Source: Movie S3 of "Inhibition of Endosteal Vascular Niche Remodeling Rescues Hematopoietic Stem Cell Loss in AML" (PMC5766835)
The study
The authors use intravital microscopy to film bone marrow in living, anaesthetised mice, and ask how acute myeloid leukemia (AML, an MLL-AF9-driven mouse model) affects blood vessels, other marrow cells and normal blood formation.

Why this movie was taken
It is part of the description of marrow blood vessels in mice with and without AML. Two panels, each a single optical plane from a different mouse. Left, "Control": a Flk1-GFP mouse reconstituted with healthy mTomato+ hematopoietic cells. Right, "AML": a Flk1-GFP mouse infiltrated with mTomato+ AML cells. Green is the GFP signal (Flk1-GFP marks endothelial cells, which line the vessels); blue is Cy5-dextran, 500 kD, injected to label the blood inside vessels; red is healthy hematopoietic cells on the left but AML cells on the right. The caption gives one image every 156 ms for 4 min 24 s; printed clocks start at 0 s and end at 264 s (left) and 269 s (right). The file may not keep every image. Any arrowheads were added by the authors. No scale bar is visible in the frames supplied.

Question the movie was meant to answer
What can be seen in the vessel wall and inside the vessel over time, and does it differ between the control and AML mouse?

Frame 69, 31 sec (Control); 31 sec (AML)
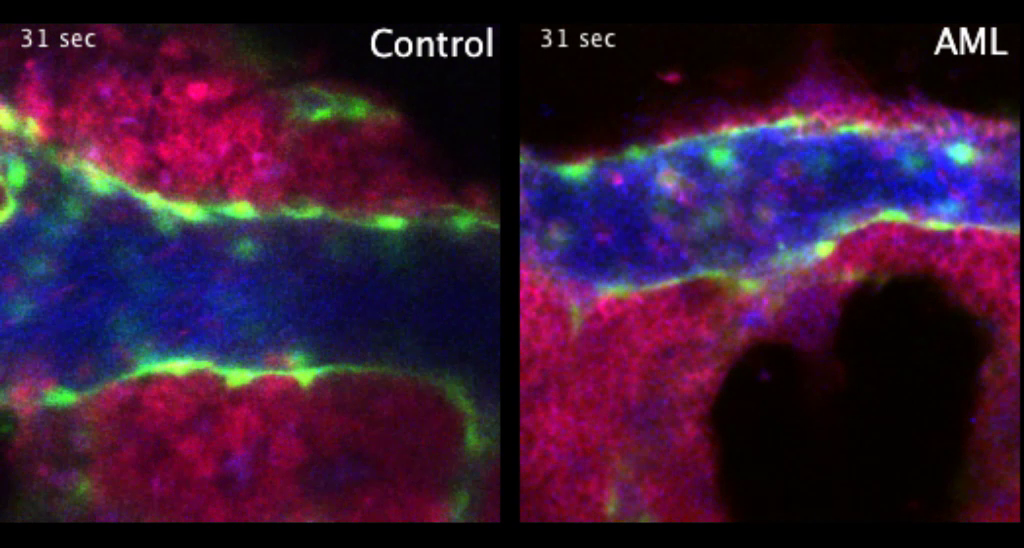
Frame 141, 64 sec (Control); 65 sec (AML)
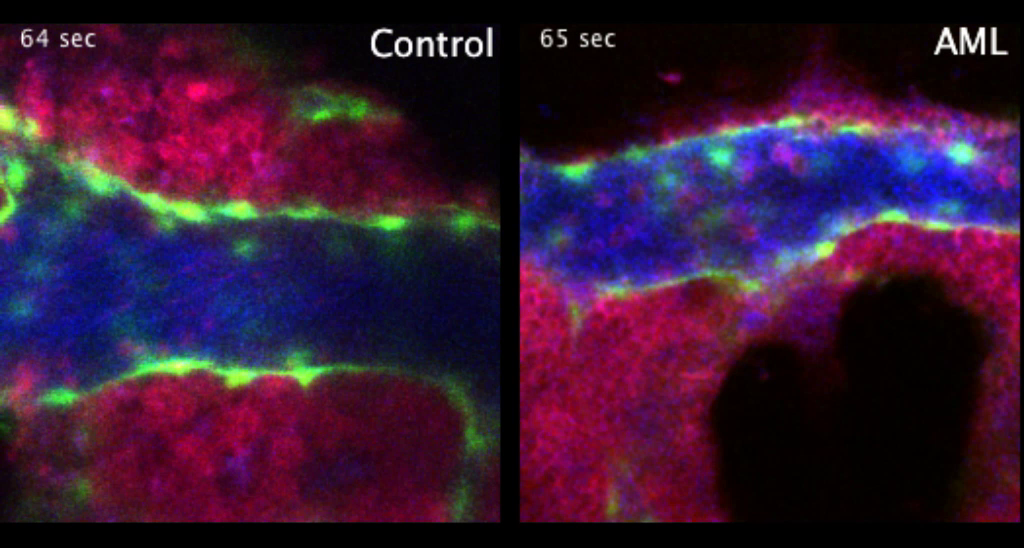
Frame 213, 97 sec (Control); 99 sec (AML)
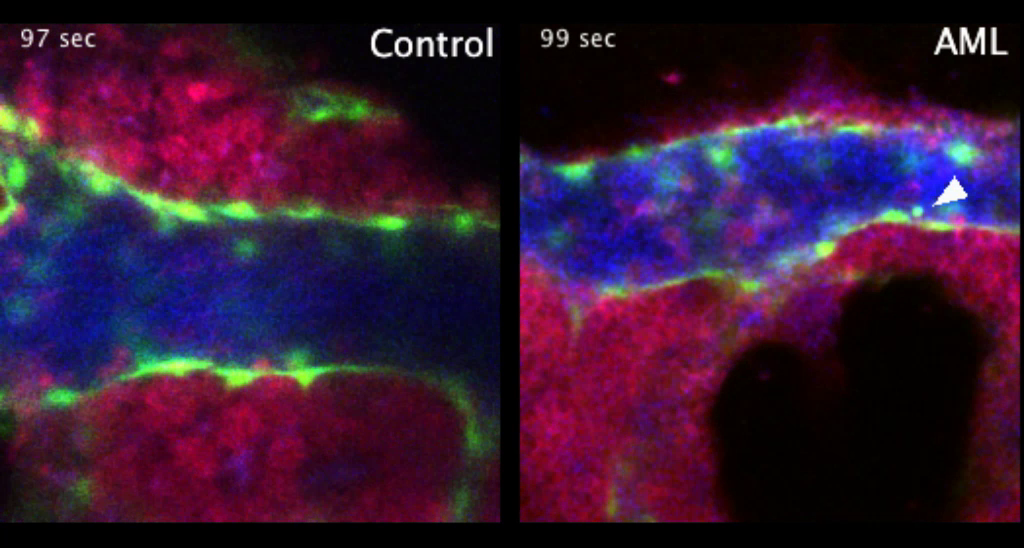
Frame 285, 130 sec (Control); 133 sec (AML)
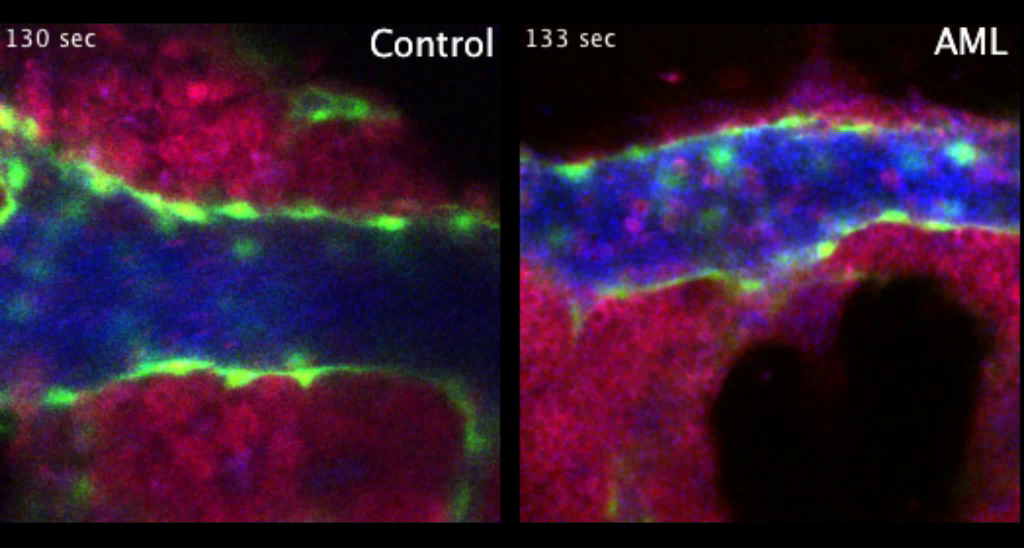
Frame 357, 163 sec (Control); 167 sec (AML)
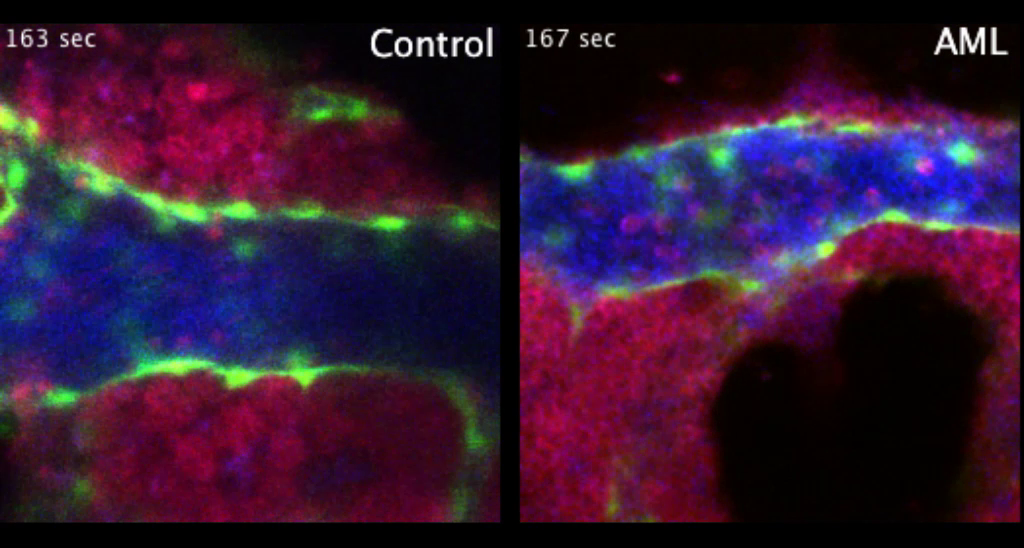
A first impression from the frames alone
The small GFP-positive bodies may be host blood-cell products (platelets, megakaryocyte or blood-cell fragments) rather than pieces of endothelium. Frames: small, round, GFP-bright bodies, each less than half an AML-cell width, pass repeatedly in the AML vessel (for example frames 197, 213, 230, 443, 525), with almost none in the control. Inference from design: the control Flk1-GFP mouse was reconstituted with mTomato+ blood, so most of its platelets and leukocytes should come from donor cells without the GFP transgene. The background states no such reconstitution for the AML mouse, so it may keep its own GFP-transgenic blood. If megakaryocytes or other blood cells express the reporter even weakly, the two mice would differ for a reason other than endothelial damage. The high brightness of some bodies and the uneven supply favour debris, but do not settle the origin.

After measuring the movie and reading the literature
Glowing blood specks are probably vessel-wall fragments
In one mouse with leukaemia, small green specks stream through a marrow vessel and are almost absent from one control vessel; the movie cannot say what they are, but marker tests on similar particles in this paper and a 2024 follow-up point to the vessel lining rather than platelets.

What could not be tested comes first. Nothing in this movie shows a platelet or endothelial marker on the filmed bodies, and no healthy, non-reconstituted reporter mouse was filmed at matched flow. Origin is therefore inferred from other samples.

The first reader asked whether the small green bodies might be platelets or blood-cell fragments carrying the reporter, with the control clean only because its blood came from donors.

The bodies are real, in one AML mouse. With arrowheads excluded I find 299 detections, against 3 in one control mouse. Crude linking makes these about 125 tracks, so the number of particles is smaller than 299. Most are at most 4 um wide (259 of 299), and linked ones move mainly one way. The control's three are streaks, so 'no debris' in the caption is slightly too strong for this clip. Injected particles show that smearing alone would leave 36% visible, but smearing with half the brightness would leave 0.3%. The contrast is therefore safe against speed alone, not against speed plus dimming.

The design concern is fair: the control is a chimera, and this is not stated for the AML mouse. But the evidence goes against its conclusion. In the source's Fig S2, small GFP+ events mostly carry VE-cadherin, CD31, endomucin and Sca-1. A platelet marker is missing there, and the marrow was dissociated. PMC11496675, using the same reporter and leukaemia type, reports that the particles are low for CD41 and CD45, occur in healthy reporter mice, rise in blood with AML and bud from endothelium. Scarcity also argues against general platelet labelling, under assumed platelet counts; a rare labelled subset remains possible.

A rival the reader missed is leukaemia-cell debris, because the AML cells carry retroviral GFP. Here only 2 of 4,734 red-cell detections have green above half of red, while 283 of 299 bodies are clearly greener than red. Sixteen are not, and could be AML debris or overlap.

Results that do not favour my reading: those 16, the 7 bodies over 5 um, unchanged total Flk1-GFP+ volume in AML (Fig S1B), and unchanged marrow particle numbers in PMC11496675. Movie S2 shows one GFP+ structure breaking up, a plausible source, not a traced one.

Verdict: observation confirmed in one mouse per group; blood-cell origin not supported; endothelial origin about 90% likely for most detections. The question has largely been answered in print, so interest is low.

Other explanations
Host platelets, megakaryocyte or blood-cell fragments as main source: about 4%. For: the control is reconstituted (chimerism over 95%), reconstitution is not stated for the AML mouse, and CD31 alone would not exclude platelets. Against: CD41-low and CD45-low in PMC11496675, VE-cadherin+ and endomucin+ here, scarcity. I found no paper testing this reporter in mouse megakaryocytes.
AML-cell debris, a rival the first reader missed: about 4%. For: AML cells carry retroviral GFP and many are GFP+ by flow. Against: of 4,734 red-cell detections in the AML lumen only 2 have green above half of red and 8 have green excess above 20, while 283 of 299 particles have red below half of green; the flow GFP+ gate is mTomato-low. The 16 redder ones could be AML debris or cells overlapping a particle.
Other, including GFP-laden phagocytes: about 2%. PMC11496675 reports immune cells interacting with such vesicles; the few bodies over 5 um could fit.
Separate question, whether faster flow or dimmer display makes the control look clean: at matched brightness 36% of smeared particles would be found, so about 22 per mm2 per frame would be expected against 0.43 seen. If control particles are also half as bright, recovery is 0.3% and the contrast cannot be judged.

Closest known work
PMC11496675 (opened): same reporter, MLL-AF9 model and marrow imaging; same circulating Flk1-GFP+ bodies (about 3 um), increased in blood with AML, with a time projection like Fig S2B. It adds CD41-low, CD45-low, wild-type and steady-state Flk1-GFP comparisons, and filmed budding. It covers most of the first reader's proposed test; the keyword 'chimera' returned no passage, so whether its mice were non-chimeric is not stated to me. Its supplementary figures were not viewed.
PMC5766835 (source, opened): endothelial markers, no CD41.
Left as new: only that the Movie S3 pair is unequal in reconstitution, and that the control clip holds 3 streaks. Neither is a biological finding.

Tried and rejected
First pass counted 512 AML detections, but many were arrowhead edges (407 within 55 px of an arrowhead); re-done excluding arrowheads, 299. This also removes real particles touching an arrowhead, so 299 is a low count. A dextran-based lumen mask bit into the vessel and was replaced by a hand-drawn one. Control peaks at threshold 20 number 11, of which 8 look like wall or out-of-focus flicker. Searches for reporter or VEGFR2 expression in mouse platelets or megakaryocytes found nothing direct. Speed in um/s is not claimed: clock and frame count suggest about one image in three was kept. Four calls to run_python were analysis passes and one ran out of memory.

